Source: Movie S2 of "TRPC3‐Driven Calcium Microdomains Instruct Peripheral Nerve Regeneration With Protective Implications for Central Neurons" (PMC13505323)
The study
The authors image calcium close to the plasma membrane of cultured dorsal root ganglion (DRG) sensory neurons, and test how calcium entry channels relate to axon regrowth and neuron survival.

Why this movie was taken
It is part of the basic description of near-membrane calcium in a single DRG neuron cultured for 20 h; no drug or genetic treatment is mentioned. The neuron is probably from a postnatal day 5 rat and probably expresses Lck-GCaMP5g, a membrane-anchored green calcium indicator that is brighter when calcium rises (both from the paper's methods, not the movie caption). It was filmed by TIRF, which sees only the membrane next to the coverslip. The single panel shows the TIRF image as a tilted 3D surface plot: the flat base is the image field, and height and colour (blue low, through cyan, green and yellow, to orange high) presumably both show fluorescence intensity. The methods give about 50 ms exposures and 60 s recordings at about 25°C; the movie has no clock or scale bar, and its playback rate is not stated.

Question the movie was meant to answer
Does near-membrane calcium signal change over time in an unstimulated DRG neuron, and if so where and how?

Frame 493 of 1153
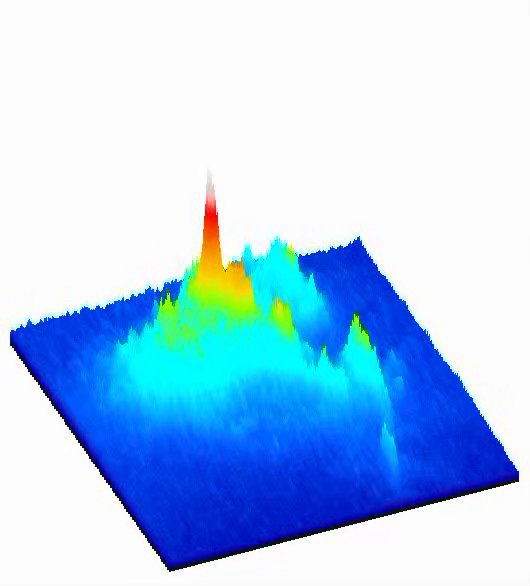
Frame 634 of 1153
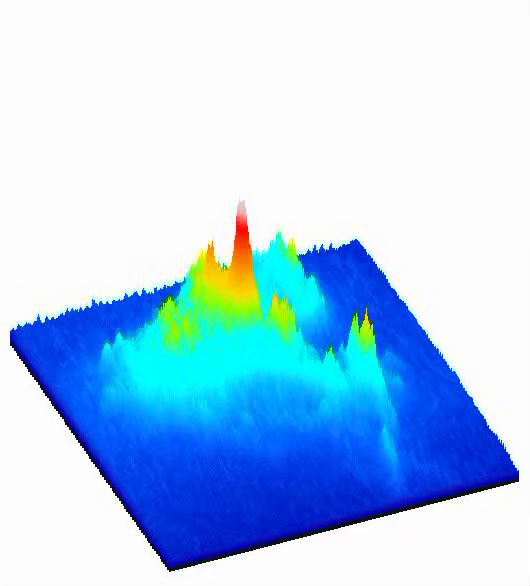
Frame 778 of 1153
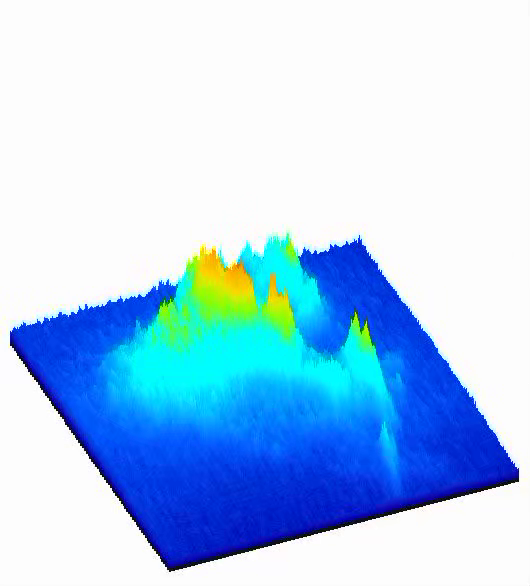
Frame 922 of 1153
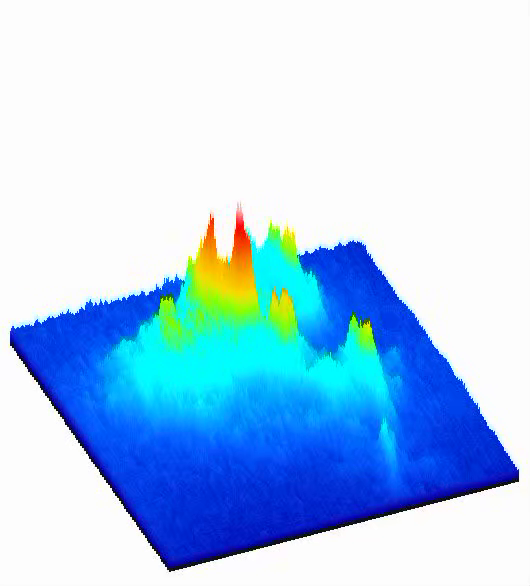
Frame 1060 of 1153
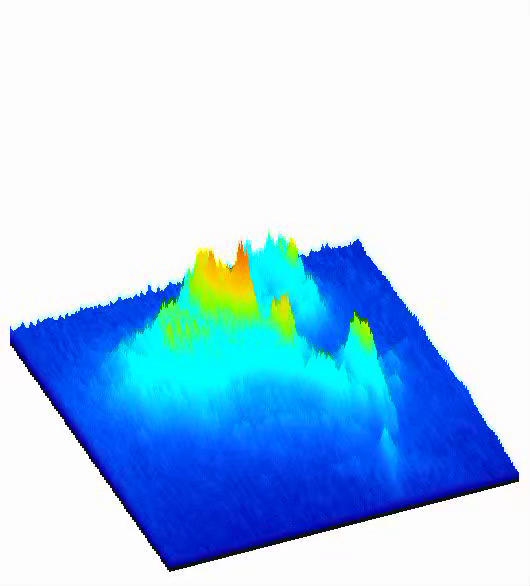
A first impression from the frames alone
Resting hotspots switch into plateaus of very different length at the same place. Seen: the far hotspot rises near frames 459-469, stays narrow and tall to about 579, then falls. It returns at about 835-875. The saddle end stays high at about 575-755, then fires again at about 815-831, 871-960 and 983-1037. At an assumed 50 ms per frame, events at one site last from about 1 s to about 9 s. Inference: a long plateau needs continued calcium supply balanced by clearance, with an on/off gate. Candidates are a tethered channel cluster with long openings, a store-operated contact site or repeated ER release. Brief sparks, or a propagating action potential, would not be expected to hold one narrow peak for seconds. The same site giving short and long events argues against a duration set only by local anatomy.

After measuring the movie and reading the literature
Same calcium hotspots give short and long events
In one unstimulated sensory neuron, two fixed patches roughly 4 micrometres wide brightened repeatedly for anything from about 0.7 to 10 seconds, which points to calcium being supplied locally for seconds at a time, though at graded levels rather than by a clean on/off switch.

The tests that would name the cause (calcium removal, channel block, store depletion, an insensitive marker, more cells) cannot be run here, so this rests on one neuron, two sites and eight events.

The observation holds. Movie S1 is the raw recording behind this surface plot: peak height and raw brightness correlate at 0.96 and 0.94. At half-maximum the far hotspot lasts 6.6, 2.1 and 0.7 s, and the saddle end 1.1, 9.5, 0.9, 4.7 and 4.0 s. A 5 s bar in Fig S1B supports about 51 ms per frame. Drift, repeated frames and neighbouring signal do not explain the events. Counts depend on the threshold, however: the saddle end gives five to ten events, and its three later ones merge into one 13 s rise at a low threshold.

Is supply sustained? Where fits worked, signals decayed with time constants of 0.17-0.58 s, so plateaus of 6-10 s need continuing calcium. That part of the interpretation is supported. A single on/off gate is not shown. The saddle end wanders through intermediate levels and its long event took 1.9 s to rise. The far hotspot speaks the other way: it rose in 0.41 s and stayed steady. So gating remains possible there.

The peaks are not narrow. Each is a patch about 4 um wide. Half-height width stayed at 31-37 pixels, but the outer skirt widened with amplitude, which weakens the idea of a sealed compartment. The saddle hotspot does look like a discrete rounded object in the paper's snapshot, so a small foot or process remains possible.

The best reading, at about 55%, is repeated bouts of entry through clustered channels. The paper attributes this kind of activity to TRPC3 by drugs, knockdown, knockout and a pore-dead control, but counts active regions in other cells; it does not test these two sites or event length. ER release is the main rival; published DRG sparks were kept only at 0.5-2 um.

The paper already plots the same behaviour at another site of this recording: Fig S1B #2, which I measured at 1.7, 0.6, 3.8 and 0.3 s. Stationary, repeating sparklets are known for other channels. What is left is a measured, longer example. Main figures were unavailable, and the authors' earlier TRPA1 paper was not found, so even that may be in print.

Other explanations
1. Sustained or repeated ER release, alone or amplifying entry: about 17%. For: DRG sparks recur subplasmalemmally; B's long event rose slowly and a small focus between A and B flickered just before. Against: analysed DRG sparks were filtered to 0.5-2.0 um width, narrower than these patches, though that filter would also have removed wide events; the paper ties smCa to influx. Untested.
2. Store-operated contact site: about 8%. Lifetimes fit; untested.
3. A small compartment (neurite foot, stub, bleb, or part of an overlying glial cell) filling as a unit: about 15% as the main reason for the shape; compatible with the best reading. For: broad tops, and B looks like a discrete rounded object in the paper's S1 snapshot. Against: bright field shows no clear stub, and the outer width grows with amplitude (rho 0.72 over 18 non-independent epochs), as spreading calcium would.
4. Focus, local membrane approach, motion, bleaching or display: about 3%. Checks oppose it, but no insensitive marker exists.
5. Indicator saturation or slow unbinding as cause of length: about 2%. Saturation or pixel clipping could still flatten the tops.
6. Action potentials: very unlikely; A and B are uncorrelated (r=0.02) and neighbours do not follow.

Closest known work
Nearest: PMC13505323 itself (opened): same recording, same behaviour at a neighbouring site in Fig S1B #2. Left as new: only the measured durations at A and B, up to about 10 s, and their graded levels.
PMC4337616 (opened, passages): TRPV1 sparklets in DRG neurons, two-state local TIRF signals; differs in capsaicin stimulation, chelator and single-channel scale. It notes that L-type and TRPV4 sparklets are stationary and typically clustered.
PMC3974850 (opened, passages): L-type sparklets, often repeating within a 13.3 s recording, durations apparently exponential; bladder muscle. It cites Navedo 2007, titled as persistent CaV1.3 sparklets (not opened).
PMC10778190 (opened, passages): spontaneous ER sparks in cultured rat DRG somata by TIRF, kept only if 0.5-2.0 um wide.
PMC5702060 (search abstract only): immobile IP3 puff sites.
The paper's ref 12 (TRPA1 smCa) was not found and may already report durations.

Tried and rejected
Clean two-state switching: not supported for B (intermediate levels, threshold-dependent merging and splitting); not excluded for A.
Narrow point-like peak: rejected; the surface plot makes a patch about 4 um wide look like a spike.
My earlier claim of a fixed border: narrowed. FWHM varies only 31-37 px, but width at 20% height runs 39-51 px and rises with amplitude (rho 0.72, p=0.0008; FWHM rho 0.50, p=0.03; epochs not independent). Tops are broad rather than flat: 0.78-0.93 of centre at 9-12 px.
My earlier 2.5 s rise for B: corrected to 1.9 s (10-90%).
Wave from A to B: no continuous front in the kymograph.
Drift, repeated frames, pixel saturation and indicator memory: insufficient to explain the plateaus.
Single-exponential fit of B's last fall failed.
Reader's argument about anatomy: varied length argues against anatomy fixing length, not against it fixing area.

